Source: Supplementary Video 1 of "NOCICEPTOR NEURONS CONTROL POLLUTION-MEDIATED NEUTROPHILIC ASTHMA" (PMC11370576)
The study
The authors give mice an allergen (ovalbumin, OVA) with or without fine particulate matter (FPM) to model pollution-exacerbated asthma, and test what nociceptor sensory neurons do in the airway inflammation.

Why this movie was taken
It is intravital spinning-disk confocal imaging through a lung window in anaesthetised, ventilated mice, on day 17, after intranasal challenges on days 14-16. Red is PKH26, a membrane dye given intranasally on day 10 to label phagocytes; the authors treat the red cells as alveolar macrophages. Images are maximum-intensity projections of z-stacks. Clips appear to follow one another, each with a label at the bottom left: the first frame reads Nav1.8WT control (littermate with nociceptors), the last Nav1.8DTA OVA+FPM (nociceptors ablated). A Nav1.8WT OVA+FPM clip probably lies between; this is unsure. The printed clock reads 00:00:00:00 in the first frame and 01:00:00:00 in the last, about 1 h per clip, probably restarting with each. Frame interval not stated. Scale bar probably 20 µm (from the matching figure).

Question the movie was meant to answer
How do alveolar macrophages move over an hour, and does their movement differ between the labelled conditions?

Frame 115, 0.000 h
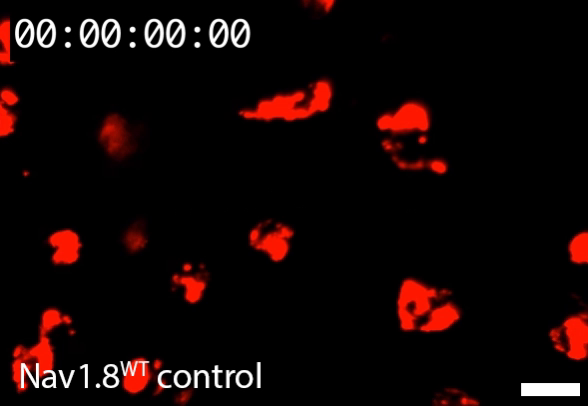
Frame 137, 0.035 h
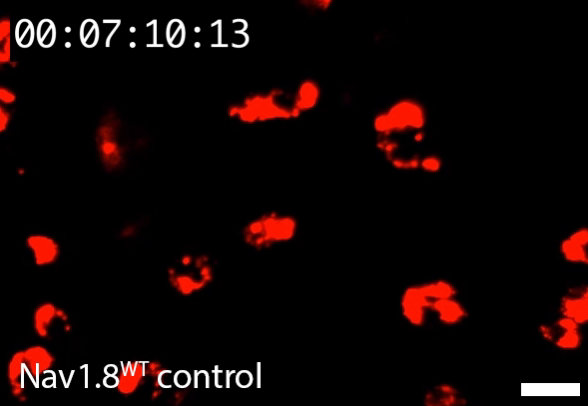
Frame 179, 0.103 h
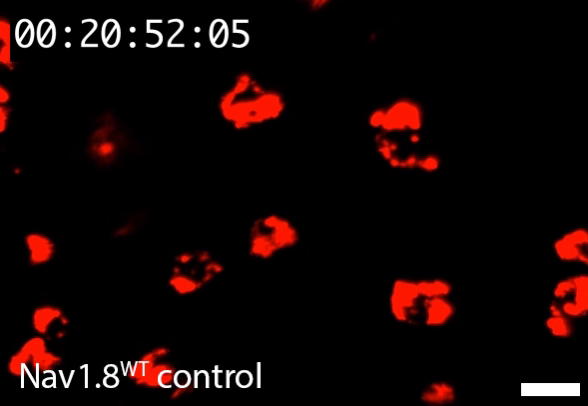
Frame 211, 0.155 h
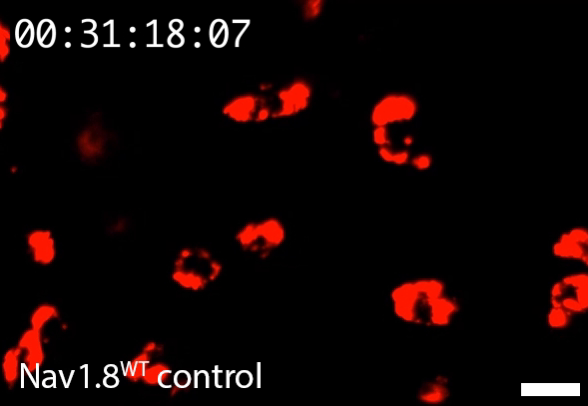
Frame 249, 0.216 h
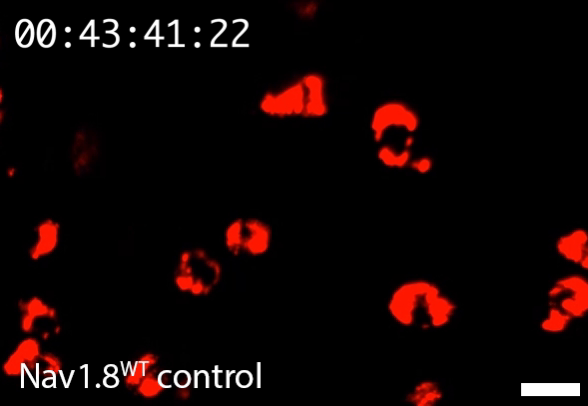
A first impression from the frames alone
Both OVA+FPM fields are quieter than control, and nociceptor ablation does not visibly restore movement. Measured in the notes after removing shared drift: dye outlines ten minutes apart overlap by just under 60% in control and about 70% in both challenged fields, and isolated cells move about 0.25 versus about 0.15 µm/min or less. Inference: challenge may suppress reshaping and crawling through particle load, adhesion or altered surfactant, independently of Nav1.8 neurons. The notes cite faster movement 24 h after inhaled nanoparticles, so the direction is not what one would simply expect. One very active cell contributes to the control value, and each condition has one field.

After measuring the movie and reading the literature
Pollution-challenged lung macrophages rock less in three films
In three one-hour films, one per group, tracked lung macrophages from mice given allergen plus fine particles moved about half as far or less over ten minutes as control cells, whether or not pain-sensing nerves were present, but control cells mostly rocked back and forth and ended the hour no farther away than those of the nerve-intact challenged lung, and the cause cannot be told.

Alveolar macrophages crawl within and between air sacs. The film asks whether allergen plus particles (OVA+FPM) slows them, and whether Nav1.8 neurons matter. The test that would settle this, replicate mice, cannot be run: there is one field per group, with 6, 9 and 5 trackable cells. Small p-values below compare cells, not mice.

Seen: over ten minutes, after drift removal, control cells move a mean 3.2 µm, neuron-intact challenged cells 1.5 and ablated challenged cells 1.1. Five of 6 control cells exceed all 9 neuron-intact challenged cells; the sixth is below two of them. Six of 6 exceed all 5 ablated cells. The order holds without the elongated shuttling cell, at three thresholds, and for distances between cells, which shared drift cannot affect, in every quarter of the hour.

Several measures weaken the first reader's account. Whole-field dye overlap for the ablated clip is no better than control at a low threshold (0.57 vs 0.60). Per-cell overlap differences are not significant, and the reshaping gap becomes marginal without the elongated cell. A first tracking pass overlapped more.

The gap also depends on time scale. At 50 minutes displacement is 3.5, 4.6 and 2.3 µm. Control cells rock: 5 of 6 tend to reverse successive ten-minute steps, against 2 of 9 and 2 of 5. Yet the bootstrap intervals for confinement overlap, so this part is suggestive. In these fields, challenge in the neuron-intact lung goes with less rocking, not less travel.

The paper plots net displacement for these groups. Figure 4C shows ablated lowest, with no p-value for control against neuron-intact OVA+FPM. That ablation does not restore movement is thus already in print, in a stronger form. Short-lag speed, reshaping and confinement were not found in the passages read.

Elsewhere, inhaled nanoparticles speed these cells up even at 24 h, diesel particles impair migration of a macrophage line in vitro, and overload lowers mobility at extreme doses. What is left as new is small: fewer short rocking movements in two challenged fields.

Untested: any cause. No OVA-only, FPM-only or unchallenged ablated clip exists; the second movie shows neutrophils. Particle load, adhesion and surfactant are guesses, and sampling of fields is the likeliest explanation. Drift in the ablated clip, 9.6 µm, exceeds that group's published mean displacement, so drift handling matters. The authors' raw tracks, re-analysed for ten-minute speed with mouse as the unit, would decide.

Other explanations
1) One hyperactive control cell (A): not the sole cause of the displacement gap (p=0.0035 without it), but it carries much of the reshaping gap, which becomes marginal.
2) Drift or breathing jitter: cell-to-cell distances keep the order and show no jitter floor; slow local tissue deformation in the control, which can look like rocking, is not excluded.
3) Display scaling and saturation: bright-pixel saturation 37-42% / 21-34% / 35-42%. It does flip the whole-field overlap of DTA; it does not change the centroid ordering at thresholds 30, 60 and 150.
4) OVA alone, FPM alone, or the DTA genotype itself: no clip separates them.
5) Nociceptor loss slows macrophages (authors' view): DTA below WT OVA+FPM at 50 min (2.3 vs 4.6 µm, p=0.016 over cells), only p=0.075 at 10 min; agrees with Figure 4C.

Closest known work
Nearest: PMC11370576 (source, opened) and its eLife version PMC13030891 (passages opened): same groups, net displacement only, ablated lowest. Left as new: only the short-lag reduction and loss of back-and-forth motion in the two challenged fields.
PMC12594175 (passages opened): PKH26-labelled alveolar macrophages by lung intravital microscopy; inhaled nanoparticles raised velocity at 1 h and 24 h. Same technique, opposite direction; no allergen, different particles.
PMC13187080 (passages opened): diesel particulate impaired transmigration of macrophage line MH-S, with lower CD11a/CD11b. Same direction as the inference; in vitro, no allergen.
PMC12014686 (review, passages opened): particle overload reduces alveolar macrophage mobility at extreme doses; here 20 µg on each of three days.
PMC4419487, PMC10206250: search openings only, not opened.

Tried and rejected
Pairwise phase correlation under-read slow drift, so leave-self-out medians and drift-independent distances were used. First-pass tracks d and v jumped between neighbours and p merged with t: d and v dropped, p re-seeded. Track u, cut by the timer mask, was dropped after looking (with it DTA self-overlap is 0.69 and equals control's 0.67). Whole-field overlap rejected as sole measure because the DTA result depends on threshold. Two scripts failed and were rerun. DTA spider-plot anisotropy noticed, not pursued.

